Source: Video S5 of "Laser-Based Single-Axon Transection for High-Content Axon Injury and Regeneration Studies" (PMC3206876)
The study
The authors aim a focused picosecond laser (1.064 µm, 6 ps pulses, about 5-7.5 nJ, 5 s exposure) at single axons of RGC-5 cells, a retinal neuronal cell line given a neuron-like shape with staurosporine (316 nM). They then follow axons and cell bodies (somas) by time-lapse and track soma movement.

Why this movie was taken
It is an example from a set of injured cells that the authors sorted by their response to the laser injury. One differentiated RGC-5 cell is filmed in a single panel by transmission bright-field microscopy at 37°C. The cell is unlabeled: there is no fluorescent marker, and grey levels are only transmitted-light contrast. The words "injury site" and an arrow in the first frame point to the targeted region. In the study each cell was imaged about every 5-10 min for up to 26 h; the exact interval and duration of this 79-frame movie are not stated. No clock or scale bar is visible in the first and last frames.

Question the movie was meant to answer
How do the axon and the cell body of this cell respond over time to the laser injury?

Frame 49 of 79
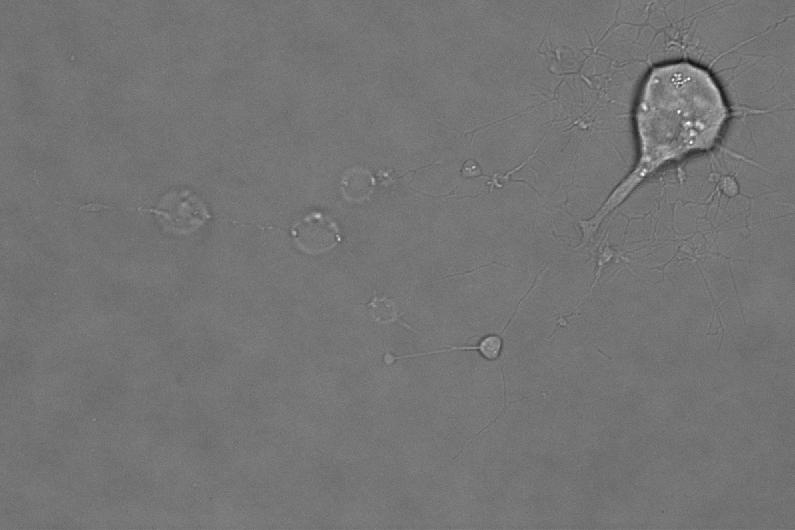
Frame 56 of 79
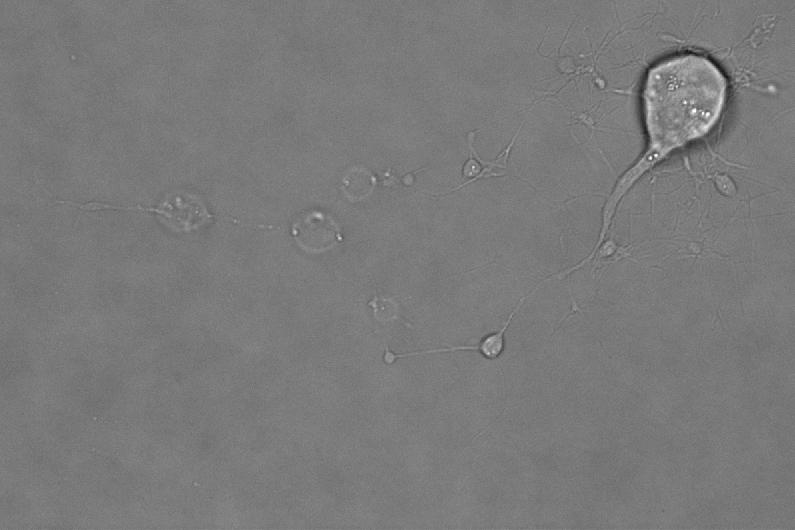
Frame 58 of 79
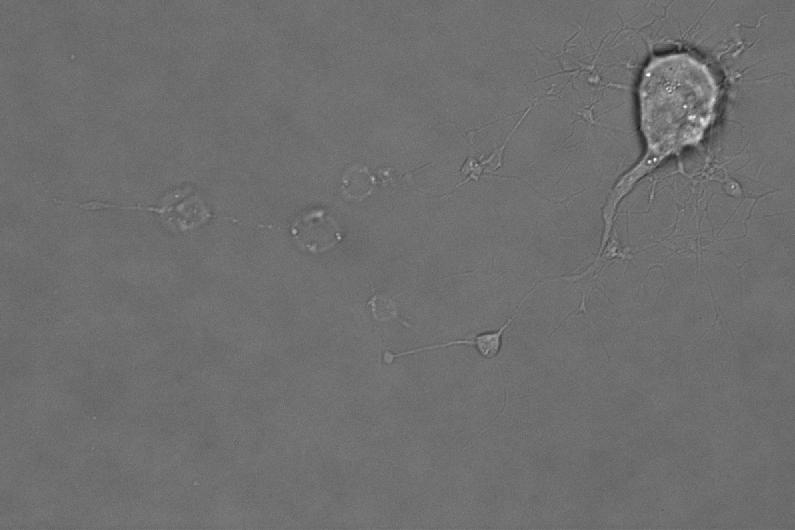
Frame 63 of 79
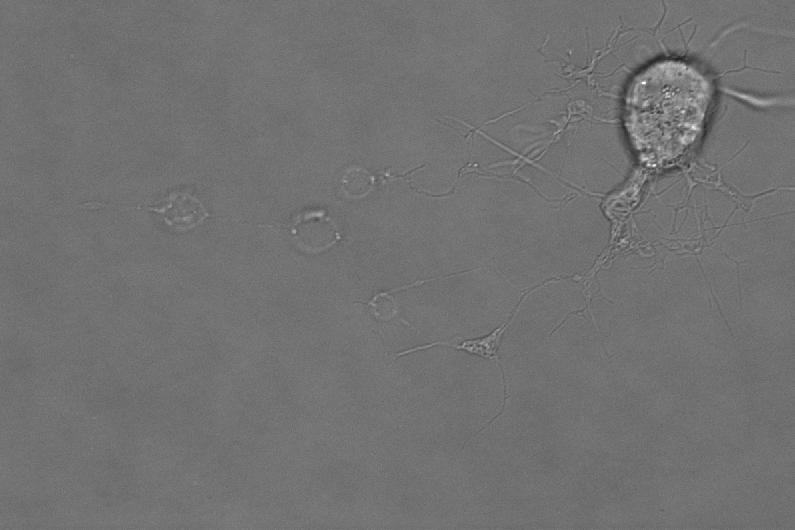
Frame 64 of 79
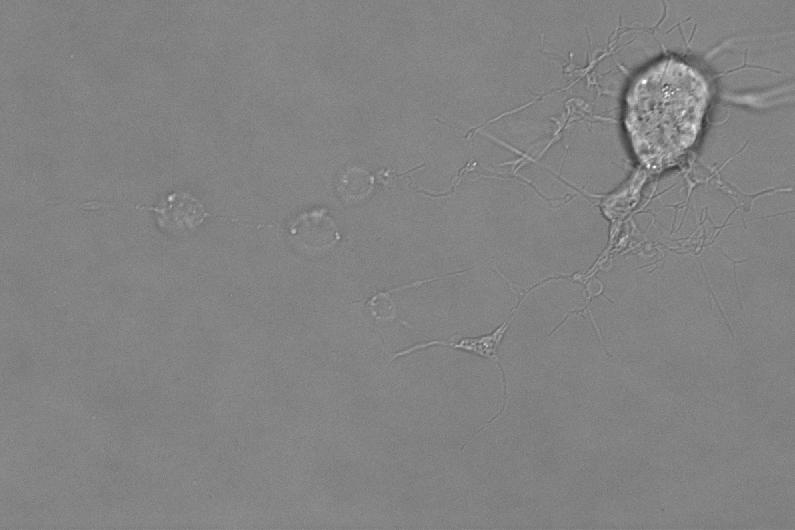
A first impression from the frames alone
A process that seems broken refills its old path and its outpost spreads again. Seen: at frame 49 the neck ends in a fork with a gap before a faint strand; by frames 54-56 it has lengthened as a tapering cord along the same route; by frame 61 the round distal swelling has become a granular triangle and a strand reaches it. Inference: a residual membrane tube could have been refilled, or a new tip could have followed the strand and fused with or merely touched the outpost. Fusion with a self-derived fragment would be unusual in a mammalian neuron-like cell, where reported axonal fusion is best established in invertebrates. Refilling is the simpler reading.

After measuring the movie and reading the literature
A neurite's thin link vanishes and returns
In one dying cell, the hair-thin link from a neurite to its swollen fragment twice faded to the limit of visibility and returned, and the fragment later flattened, but unlabelled images cannot show whether the link broke, refilled or rejoined.

Two tests come first because they are missing. No label shows whether membrane or cytosol was continuous, and no valid measurement was made of the isolated fragments, because my texture windows lay largely beside them (a check against). The conclusions below are limited accordingly to one process in one cell.

The cell is injured on its upper axon, rounds up and dies. Its second process, not the marked target, thins to a strand leading to a round outpost. The first reader saw the strand broken at frame 49, refilled by 56, and the outpost spreading by 61.

What is seen: the strand is plainly continuous at frame 48 (ridge 7.64). A stretch of about 30 pixels near the neck then falls to 1.81, 1.65 and 1.69 in 49-51, where blank areas reach 1.7-1.8 at their 95th percentile; only frame 49 exceeds blank. It returns at 2.49 in 52 and 4.56 in 54. A second fade, elsewhere on the strand, occurs at 59 (1.63), with return at 60 (3.78). Both fades end in return. A reference strand stays strong and drift is within a pixel, so the loss is local. The distal path is kept; the proximal path moves with the neck.

What is not shown is a break. In Video S2, one thin link to a swollen outpost looks broken at 82, 85 and 115 and whole at 88, 95 and 120 on one path. That case was judged by eye and goes with focus changes, so it shows that invisible need not mean absent without proving the same cause here. I favour an intact, very thin strand, at about 55%; a real break followed by contact or joining remains at about 30%.

Refilling is also unproved. The thick cord does not advance steadily to the outpost in 53-59. The outpost's roundness steps down at 59 (form factor 0.83 to 0.69), when the link is undetectable, and its area reaches 1072 pixels by 64. However, a pointed corner is visible by 57-58 while the link was present, so timing does not exclude delivery or pull through the strand. By eye, soma, neck and an upper fragment change in the same few frames and blebs follow; soma texture did not confirm a step. A whole-cell change before death is therefore only the likelier reading.

The paper describes Video S5 only as a dying cell, but reports reconnection of a cut process in Video S2. Fusion with a self-derived piece would be unusual in a mammalian cell, and nothing here tests it. This is a modest case of a kind the paper already shows.

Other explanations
(1) Real break at 49-51, then a neck branch touching or joining the strand: about 30%. For: blank-level contrast in 50-51, displaced proximal route from 52. Against: needs a second break and join at 58-60; no retraction of the free end seen in 49-51. Contact and fusion cannot be separated.
(2) Refilling through the strand as the cause of flattening: about 20%. For: strand thickens in 53-57; the stretch next to the outpost is strong in 55, 56, 58 and 59 (9.8, 10.5, 12.0, 10.2). Against: the cord end does not advance through 59; other parts of the cell change together by eye. Pull by the strand on the outpost would also give the pointed corner.
(3) Frame-wide focus, drift or splice artefact: under 10%. Brightness steps exist at 47 (+10) and 64 (+17 grey levels), none of comparable size at 49 (mean -4) or 59 (+3).
(4) A travelling widening like the actin waves in PMC4805541: possible for 48 and 53-57, untested.

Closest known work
Nearest: PMC3206876 (opened), same cell line and laser, reports reconnection of a laser-cut process with its distal piece. Same: a visible link to a self-derived piece returns. Differs: this process was not the marked target, a break is not shown, and the cell dies. What is left as new: only that the link's brief fades and return in this one dying cell are not described. PMC4805541 (opened, passages): actin waves transiently widen neurite shafts of hippocampal neurons; labelled, not dying cells. PMC7484768 (opened, passages): a protocol stating no evidence of spontaneous fusion of transected mammalian axons. PMC7255867 and PMC7255869 (search openings only): axonal fusion after laser cuts in C. elegans. PMC6890775 (search opening only): light-induced retraction and regrowth of neurites.

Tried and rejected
A whole-strand trace gave a weakest link of 1.6 in 49-51 against a blank 95% of about 1.26-1.3, seeming to prove continuity. It was set aside because filaments near the neck can raise it; the gap-only test gives the detection limit. The first gap-only blanks were contaminated by other processes and replaced. Fixed-window texture is not usable for the fragments: on checking against the pictures in checks, the windows for the upper fragment and the left fragments lay largely beside them, so their flat values say nothing. This control was not re-run, the call limit being nearly reached. Outpost texture fell (56: 13.3, 59: 6.7, 63: 8.0), so 'granular' rests on viewing only. A script with no output and a segmentation that merged tails were replaced.

